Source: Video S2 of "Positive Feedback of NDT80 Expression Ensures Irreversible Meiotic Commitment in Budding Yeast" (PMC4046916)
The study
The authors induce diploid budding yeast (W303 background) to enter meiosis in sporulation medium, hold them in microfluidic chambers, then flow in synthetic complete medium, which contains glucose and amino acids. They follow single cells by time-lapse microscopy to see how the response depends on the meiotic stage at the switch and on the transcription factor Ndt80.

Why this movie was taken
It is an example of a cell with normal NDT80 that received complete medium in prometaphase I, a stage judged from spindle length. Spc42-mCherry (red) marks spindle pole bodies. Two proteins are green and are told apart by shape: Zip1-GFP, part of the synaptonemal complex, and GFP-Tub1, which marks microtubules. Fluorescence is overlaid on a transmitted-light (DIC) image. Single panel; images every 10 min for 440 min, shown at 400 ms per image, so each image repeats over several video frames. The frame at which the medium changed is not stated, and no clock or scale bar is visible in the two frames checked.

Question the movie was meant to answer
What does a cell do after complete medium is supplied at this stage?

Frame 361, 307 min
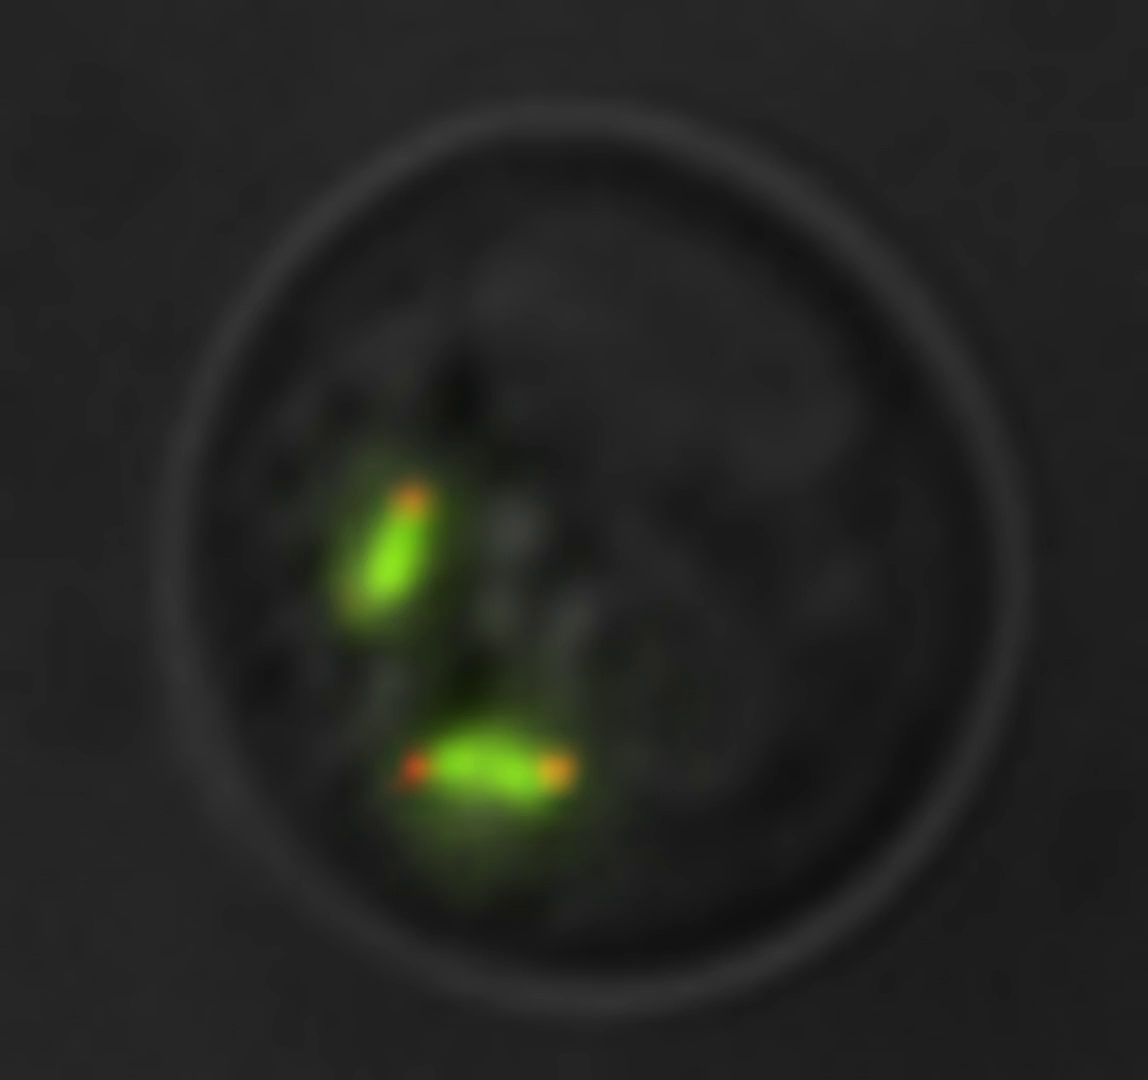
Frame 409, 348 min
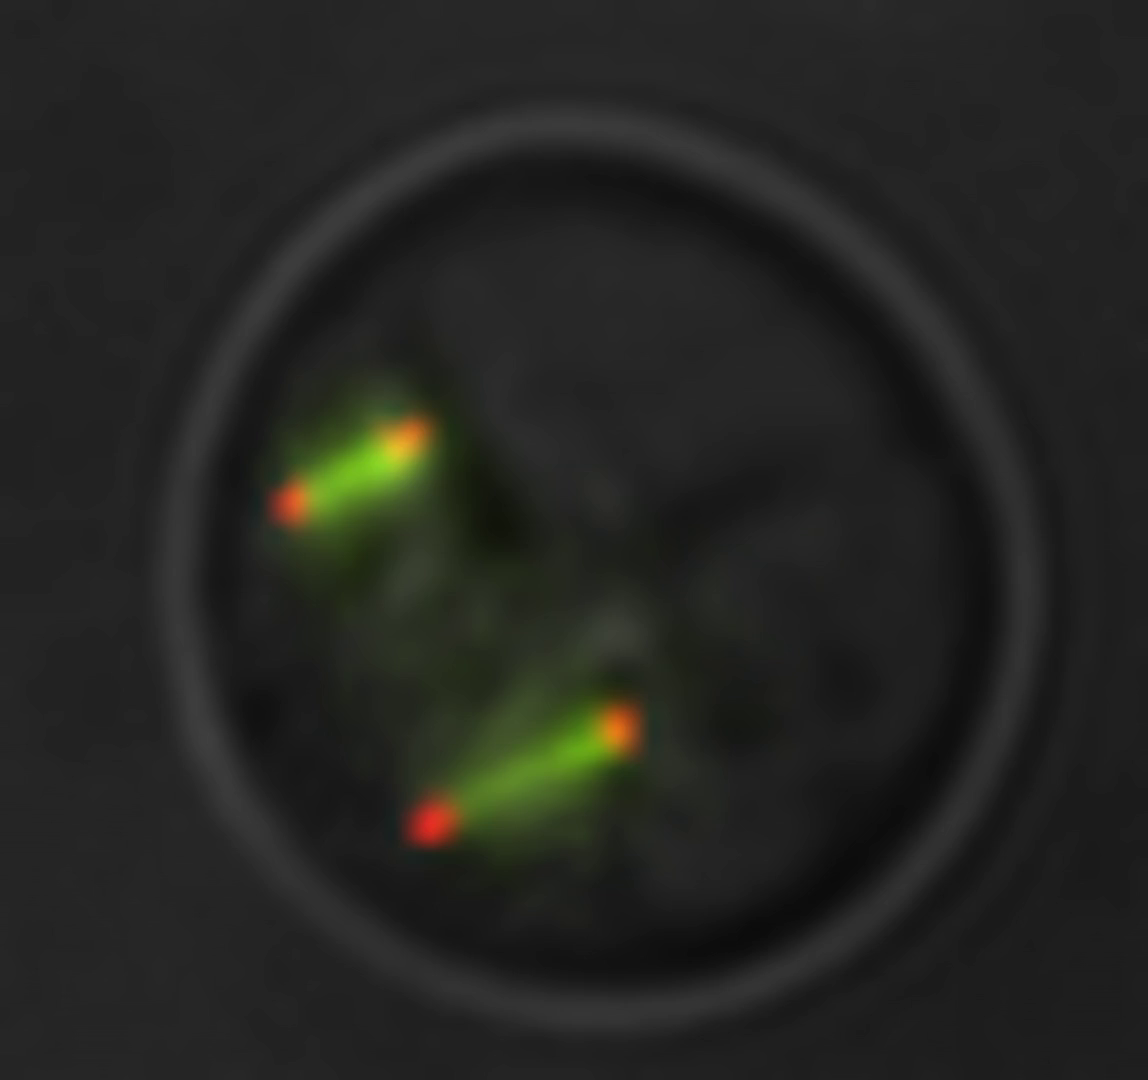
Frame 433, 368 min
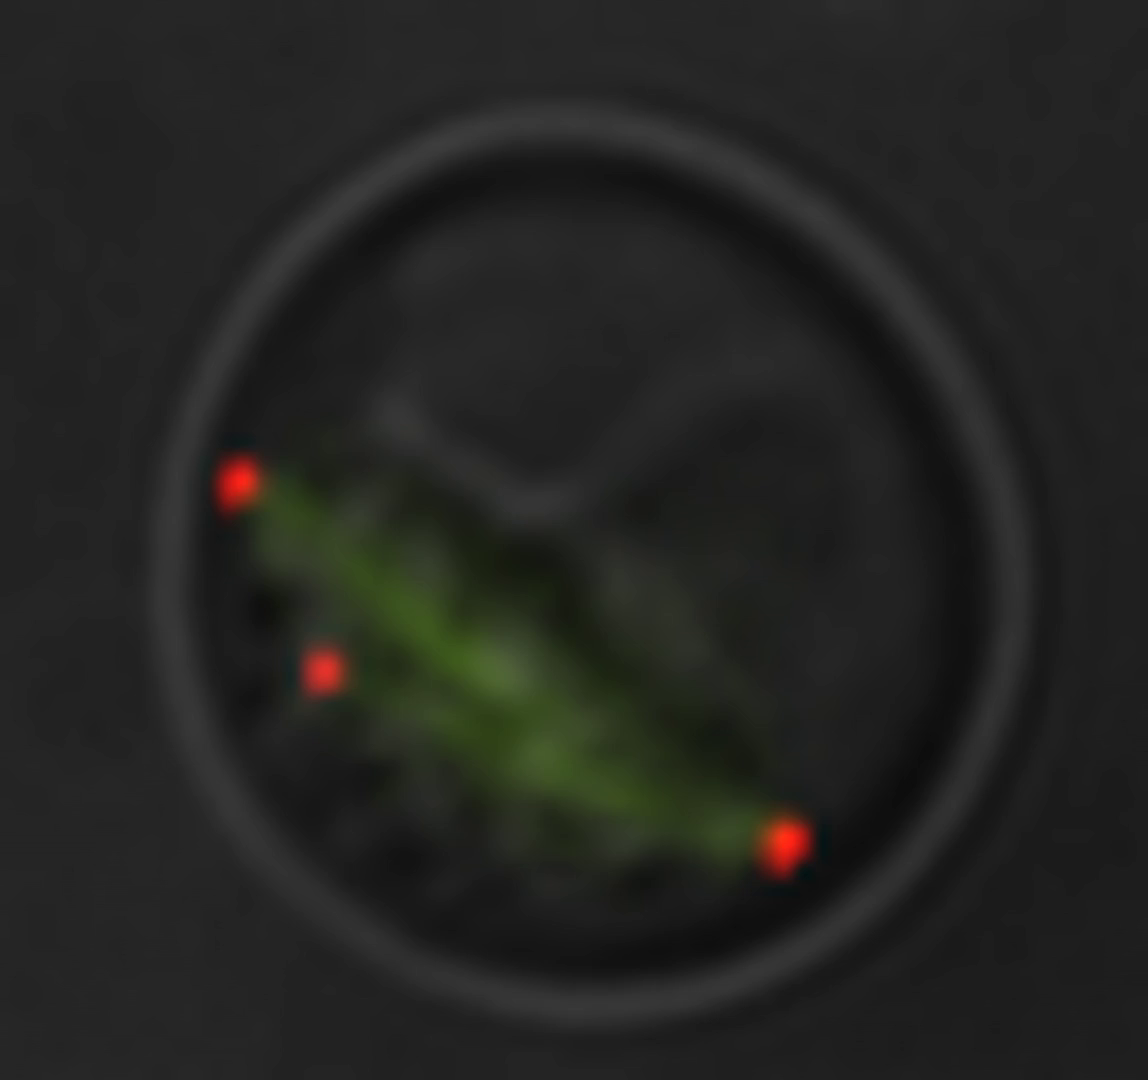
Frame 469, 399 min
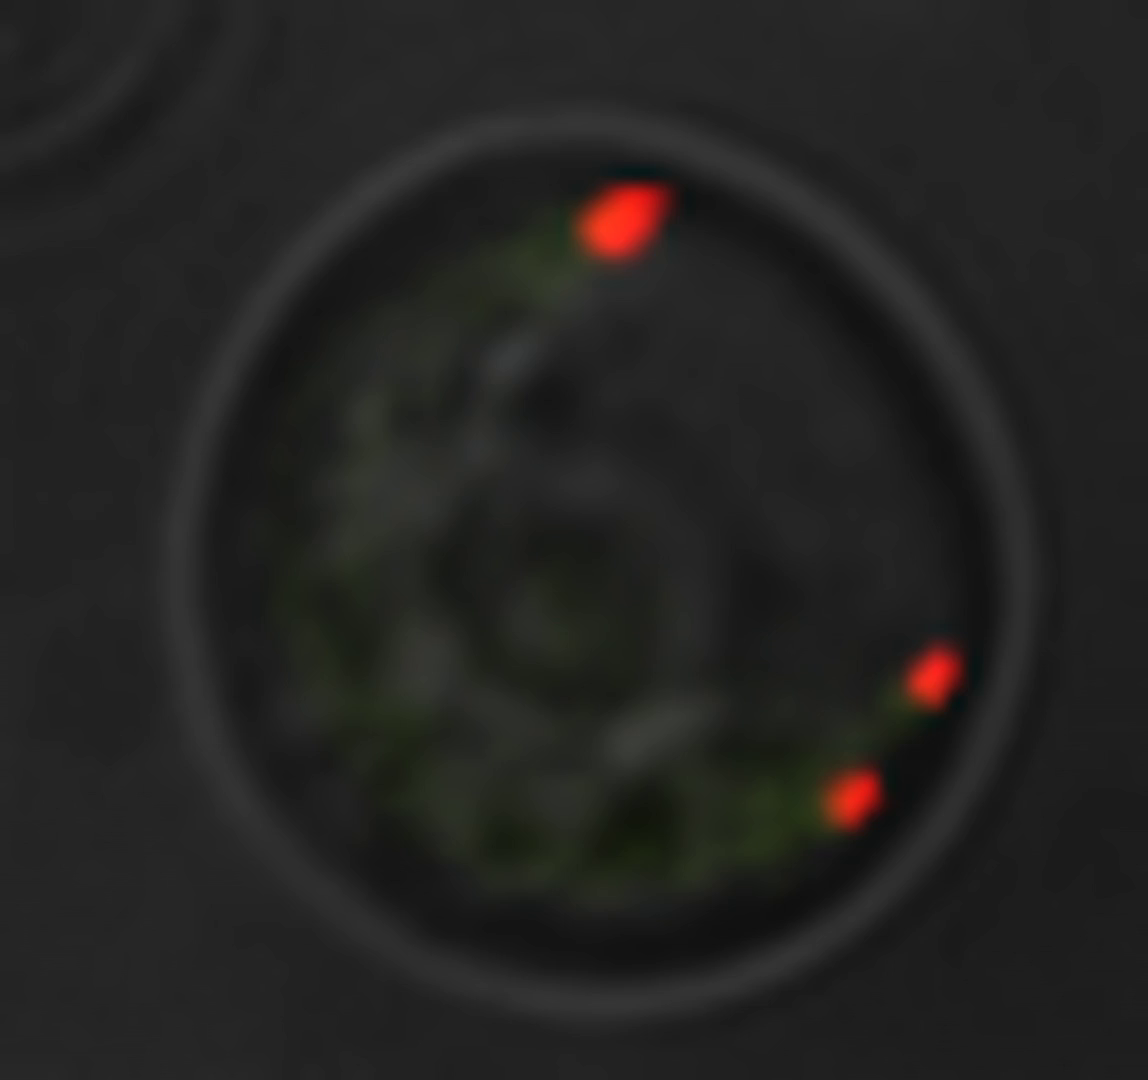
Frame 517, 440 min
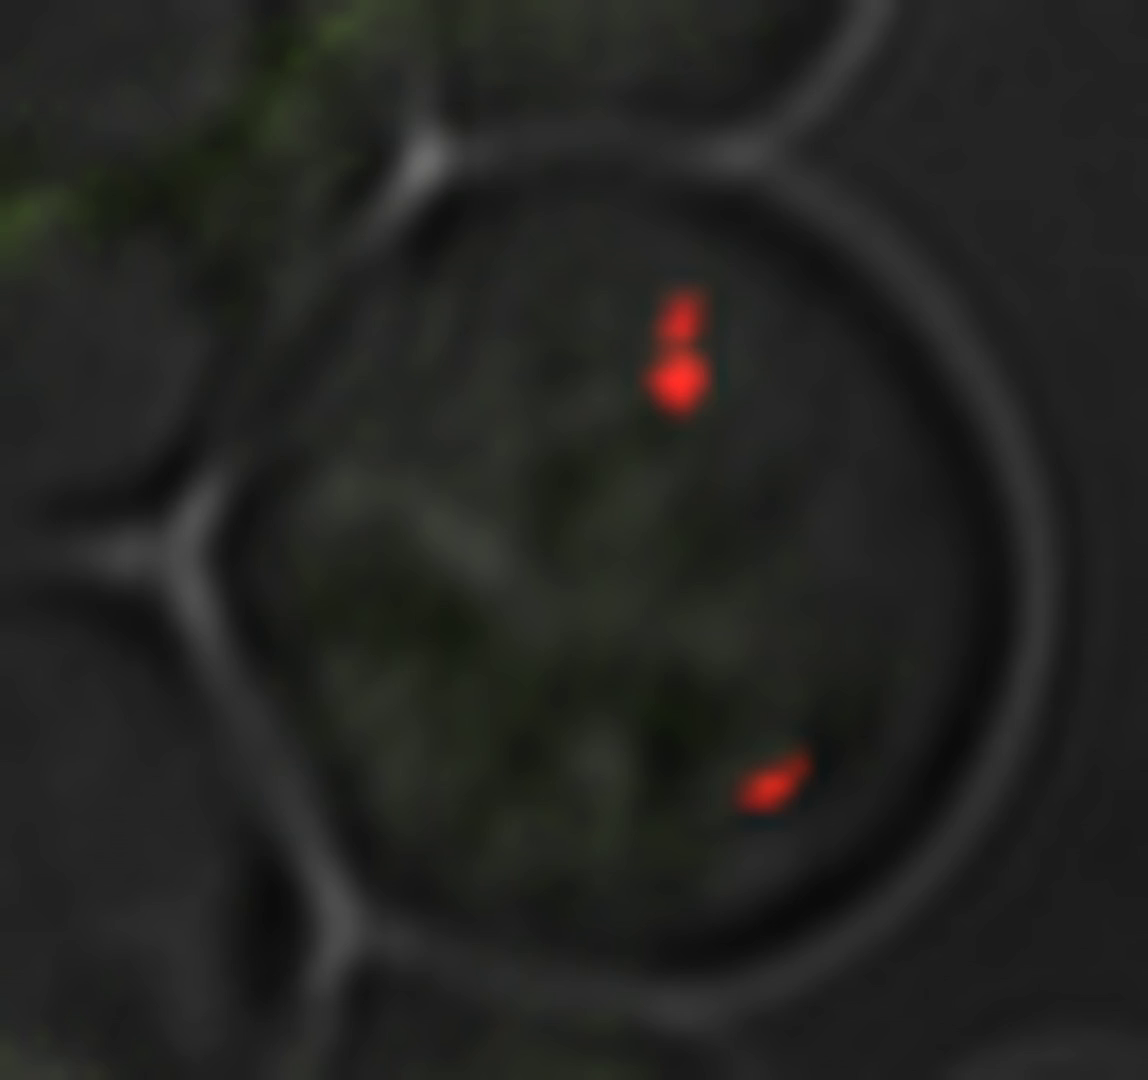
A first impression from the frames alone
After the meiosis II spindles fade, the two pole groups keep closing on each other around the far cortex instead of recoiling. Seen: at about 390 min the pole pairs sit on opposite sides of the cell, with the bowed spindles running the long way round. By 399-427 min, with GFP-Tub1 tracks broken up or gone, the upper group has moved roughly 80-90 degrees along the cortex. The lower group moves about 40 degrees the other way, mostly in the last step. They end about 30 degrees apart, still near the cortex and opposite the former midzone. The opposite directions rule out simple cell rotation. Inference: motion continues in the direction of spindle elongation without a visible spindle. After meiosis I the poles instead moved back inward. Possible drivers are cytoplasmic microtubules too faint to see, growing prospore membranes, vacuole pressure guiding haploid nuclei, or early nuclear regrouping in a cell finishing meiosis in rich medium. By 440 min they separate again, so the gathering is transient.

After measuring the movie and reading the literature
Growing spindles carry yeast poles around the cell
In one yeast cell the poles of the second meiotic division move towards each other around the far edge, but faint, lengthening spindles are still stretched between them for most of that time, so ordinary spindle growth inside a round cell is the simplest, though untested, explanation.

Untested first: nothing in this movie tests cause, depth is lost in projection, and there is one cell with one anaphase II. The three other movies opened show none.

The first reader saw the four meiosis II poles close on each other round the far edge after the spindles had faded, and inferred movement without a spindle.

The movement is there. The gap between the pole groups shrinks in 4 of 4 intervals, from 182 to 29 degrees between frames 445 and 493, then widens. Through frame 481 most of it is the upper group (71 degrees against 14). Rotation or rolling alone cannot shorten the chord between the groups this much, even with the groups at opposite depths.

The spindle-free premise fails through 481. Averaging and rescaling the green channel shows arcs joining the pole groups in 4 of 4 images, and weakly at 493. The middle of the arc is 5.8, 5.2, 3.9, 3.1 and then 2.2 times the cell interior, against 1.4 and 1.3 in the last two images, where no arc is seen. To frame 481 the arc grows by about 1.5 cell radii while the gap closes by about 1.2. A spindle longer than the cell is wide must bend along the edge, and its ends then approach on the other side. That step is inference.

Several measurements go against this. From 481 to 493, the largest step, the gap closes about 0.9 radii but the arc grows only 0.39. The middle of the arc is weak at 481 and falls below the interior mean at its lowest point at 493. Total arc signal drops by a third. Only two red objects are resolved at 493 and three at 505, with neighbours pressing on the cell. I therefore leave the last step open. The later inward move, like that after meiosis I, is seen at 517 but not at 505.

The paper times anaphase II at 90 minutes in wildtype, so this period is still anaphase II by its staging. Figure 2E seems to show this cell with bowed spindles, ending before the closing; Figure 2F shows another bowed pair. Convergence was not found in the passages and figures seen. Microtubules in the cytoplasm are unlikely drivers because Spc72 leaves the poles at anaphase I. Prospore membranes or the vacuole could contribute; there is no marker.

What is left as new is small: in one cell, meiosis II spindles seem to wrap well beyond one cell diameter. Tracking poles and tubulin in 3D every minute, in many cells and both media, with microtubules removed after anaphase II begins, would decide it.

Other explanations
1. Spindle-independent pole transport throughout (first reader): about 7% for 445-481, because arcs are present in 4 of 4 images. For the last step it is open: about 20%, since closing outruns arc growth.

2. Half-spindles or nuclear GFP tails trailing poles moved by something else (vacuole, prospore membranes): about 10-15% for 445-481. For: weak midzone at 481; prospore membranes grow from these poles and can hyperelongate in exit mutants. Against: the arc's middle is 4-5 times interior at 457-469. No marker here.

3. Cytoplasmic microtubules: under 5%. Spc72, the gamma-tubulin complex receptor, leaves poles at anaphase I.

4. Rigid rotation or roll: excluded as the only cause. A shared rotation is possible.

5. Depth movement, pole swapping or compression by neighbours: unlikely through 481; about 35% as an important part of the apparent 481-493 step and of 505-517.

6. Early nuclear regrouping or return to growth: about 3%. The groups separate again, there is no bud, and the legend says the cell forms spores.

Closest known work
Nearest: PMC4046916 (source; passages and figures opened). Same: bowed anaphase II spindles, apparently in this cell, and a 90-min anaphase II. What is left as new: the later wrapping and pole convergence, in one cell.

PMC10890087 (passages opened): wild-type spindles disassemble before prospore membrane closure; tubulin fragments persist and membranes hyperelongate in sps1, ama1 or cdc15 mutants; anaphase II 10-20 min in SK1, far shorter than here. Differs: no pole motion round the edge in passages read.

PMC8844990 (passages opened): Spc72 lost from poles at anaphase I, against astral microtubules as driver.

PMC6711709 (passages opened): nuclear remodelling and vacuolar lysis around meiosis II; no pole convergence in passages read.

PMC10621906 (passages opened): late anaphase defined as a fully elongated spindle with weakened midzone, consistent with thin arcs.

PMC2584027 (passages opened): septins on spindles until the end of meiosis II; no pole tracks.

No title or opening returned by the searches described this motion; that is a limited search of open-access papers.

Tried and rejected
Rigid rotation or roll as sole cause (chord test). Spindle-free drift through 481. Repetition sought in S1, S3, S4: no anaphase II. The first ridge script failed and was corrected; the annulus profile in a check was replaced by ridge tracing. My earlier wording that the poles recoil as soon as the arc goes was narrowed: at 505 they separate but do not move inward. My earlier wording that arc length doubles by 493 was narrowed to 1.8-fold by 481. Not done: vacuole, membrane or drug tests (no markers), separate tracing of the two spindles.

